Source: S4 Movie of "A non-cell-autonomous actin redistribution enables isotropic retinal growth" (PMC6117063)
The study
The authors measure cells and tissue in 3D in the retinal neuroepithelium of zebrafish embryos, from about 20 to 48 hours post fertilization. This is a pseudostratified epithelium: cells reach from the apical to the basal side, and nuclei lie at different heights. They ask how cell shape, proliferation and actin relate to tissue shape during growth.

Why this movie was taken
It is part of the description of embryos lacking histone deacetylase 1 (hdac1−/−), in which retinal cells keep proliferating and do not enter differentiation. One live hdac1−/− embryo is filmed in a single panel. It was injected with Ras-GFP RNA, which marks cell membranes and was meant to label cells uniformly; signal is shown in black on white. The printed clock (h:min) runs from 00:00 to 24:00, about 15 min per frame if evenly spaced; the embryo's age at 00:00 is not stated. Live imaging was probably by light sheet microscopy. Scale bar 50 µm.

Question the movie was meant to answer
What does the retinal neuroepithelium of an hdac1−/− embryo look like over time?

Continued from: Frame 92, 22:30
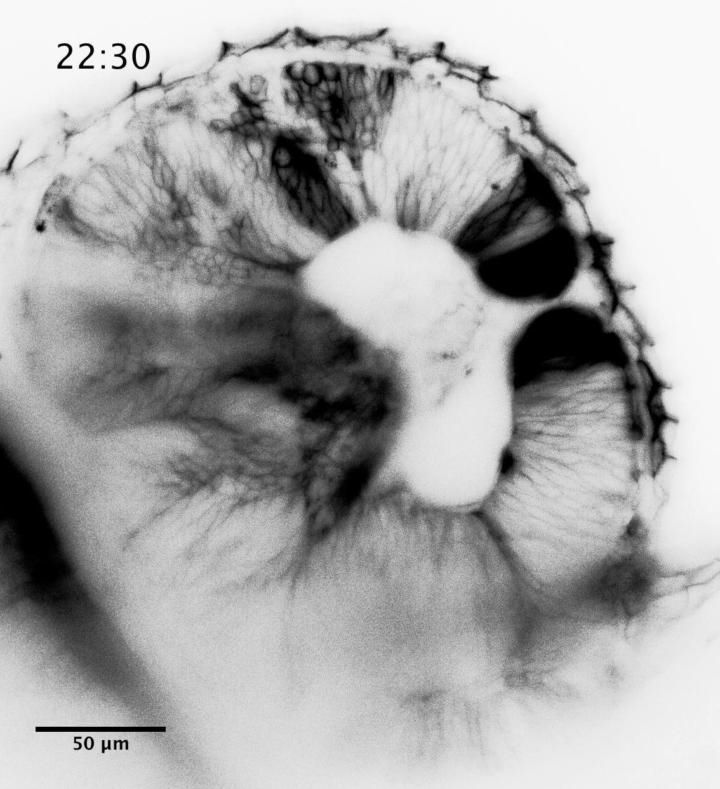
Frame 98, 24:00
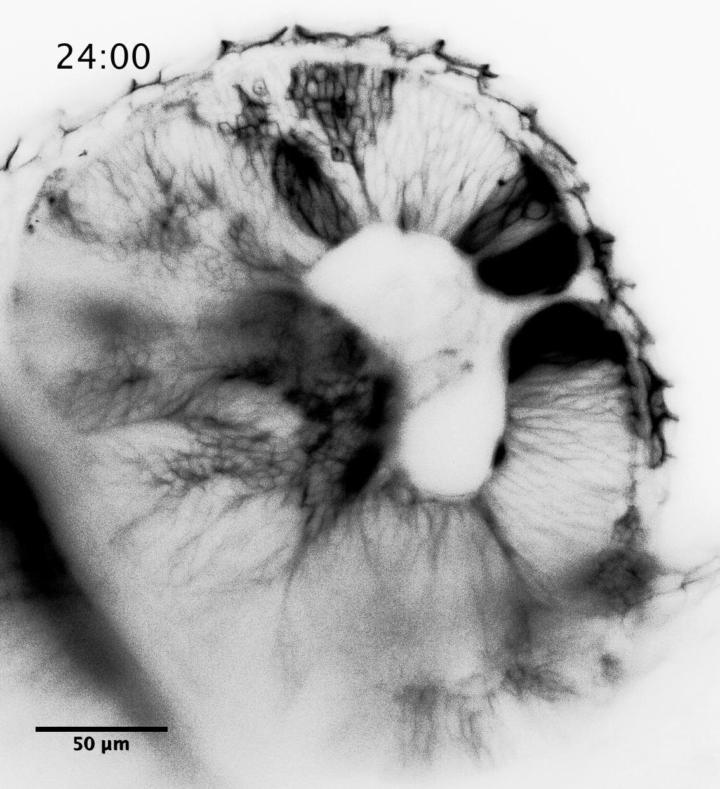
The epithelium ends the movie probably still cycling, and with its outline still breaking up in one place. In the far lobe the pale apical gap widens at its neck from about 5 to 7 µm to 8 to 10 µm, so the ragged group and the ring-shaped cell stand nearly free of the wall. The ring now encloses a small bright spot, more like a dying or extruded cell than a dividing one. The wedge beside the gap keeps its epithelial form: most of its rounded cells give way to columnar profiles, as if finishing division and re-elongating. Loss of order is therefore local.

In the yolk-side wall a rounded cell about 8 µm across becomes clear at the apical edge by 23:00, persists through 23:45 and is gone by 24:00. That lifetime suits mitosis better than lingering death, although its daughters cannot be followed. Another rounded cell stands among the strongly labelled cells near the far lip. The strongly labelled body on the yolk-side basal border still bulges slightly into the cavity.

The cavity's inner tip recedes only about 4 µm, and the yolk-side wall thickens only slightly. The brain-facing fan sharpens again, so its earlier blurring may have been focal. No neuronal layers are evident, consistent with prolonged proliferation, but bending, lengthening and drift cannot be fully separated in one section.

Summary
The retinal neuroepithelium is one layer of elongated progenitors spanning from the outer apical to the inner basal surface. Rounded apical cells, probably mitotic, come and go throughout; one lasts from about 23:00 to 23:45. Before 02:15, most changes reflect embryo drift. The outline then widens from roughly 200 µm at 08:15 to 240 µm by 24:00, mainly toward the brain.

The sheet's apical outline is disturbed at three places. A notch in the brain-facing wall near the yolk, clear by 02:00, is lined by rounded cells at 04:30 and becomes a seam about 35 µm long by 06:00. A second dip opens in the brain-facing wall by 12:15 beside an arched band of cells. In the far lobe, disorder from 15:00 leads to a pale apical gap about 24 µm deep by 21:30. Next to that gap the far lobe thickens from about 50 to 64 µm; a neighbouring sector changes little, and the yolk-side wall ends near 50 µm. The brain-facing wall cannot be measured reliably, because its cells are cut partly end-on. Crowding by continued division, causing local buckling, is the likeliest explanation, although changing section level contributes.

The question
The movie answers this largely. The hdac1−/− retina remains a continuous, unlayered cup of mostly radial progenitors, enlarges, and loses its even shape. The seam and its rounded cells (06:00), the dip and arch (13:30) and the gap (24:00) suggest folding; the yolk-side wall stays regular. This agrees with other work: hdac1 mutants are reported to have perturbed, folded retinas while controls stay smooth, and Hdac1-depleted retinas are reported to buckle as nuclei become tightly packed (PMC12063663). In a companion film, another mutant has a small apical notch opposite its fissure by about 32 hours, while its heterozygous control's outline stays smooth.

Absence of neuronal layers fits failed differentiation, but Ras-GFP reports neither fate nor cycling. One optical section of one embryo, of unstated age and without a control in the same film, cannot fully separate folding from oblique sectioning or establish that losing Hdac1 caused the shape change.

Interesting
1. Mitotic-looking cells deep in the wall. Rounded cells line the seam near the yolk, only about 25 µm from the cavity at 06:00. If progenitors still divide only apically, they map an infolded apical surface; otherwise divisions have become displaced. Confidence in a fold is moderate, because the optic stalk region cut obliquely could look similar. An apical junction marker with phospho-histone H3 in 3D would test this.

2. Persistent strong label at the cleft lips. Both lips stay intensely labelled from 08:15 to 24:00 while Ras-GFP becomes weak in much of the wall. Lip cells may divide less and so dilute it less, or cells may have arrived around the rim; uneven RNA inheritance is equally plausible. Confidence is low. Photoconverted nuclear-label dilution and lineage tracing would distinguish these.

3. Changing strands in the cavity. A mesh of fine strands near the cleft (16:30) has rearranged by 24:00, between clear pockets without cell outlines. The choroid fissure is a known entry route for periocular mesenchyme and hyaloid vessels (PMC7215994), so these are probably such cells; a lens would be expected to show a cell mosaic. Confidence is high that they change, moderate on identity. Vascular and neural-crest reporters, with lens and laminin staining, would identify them.

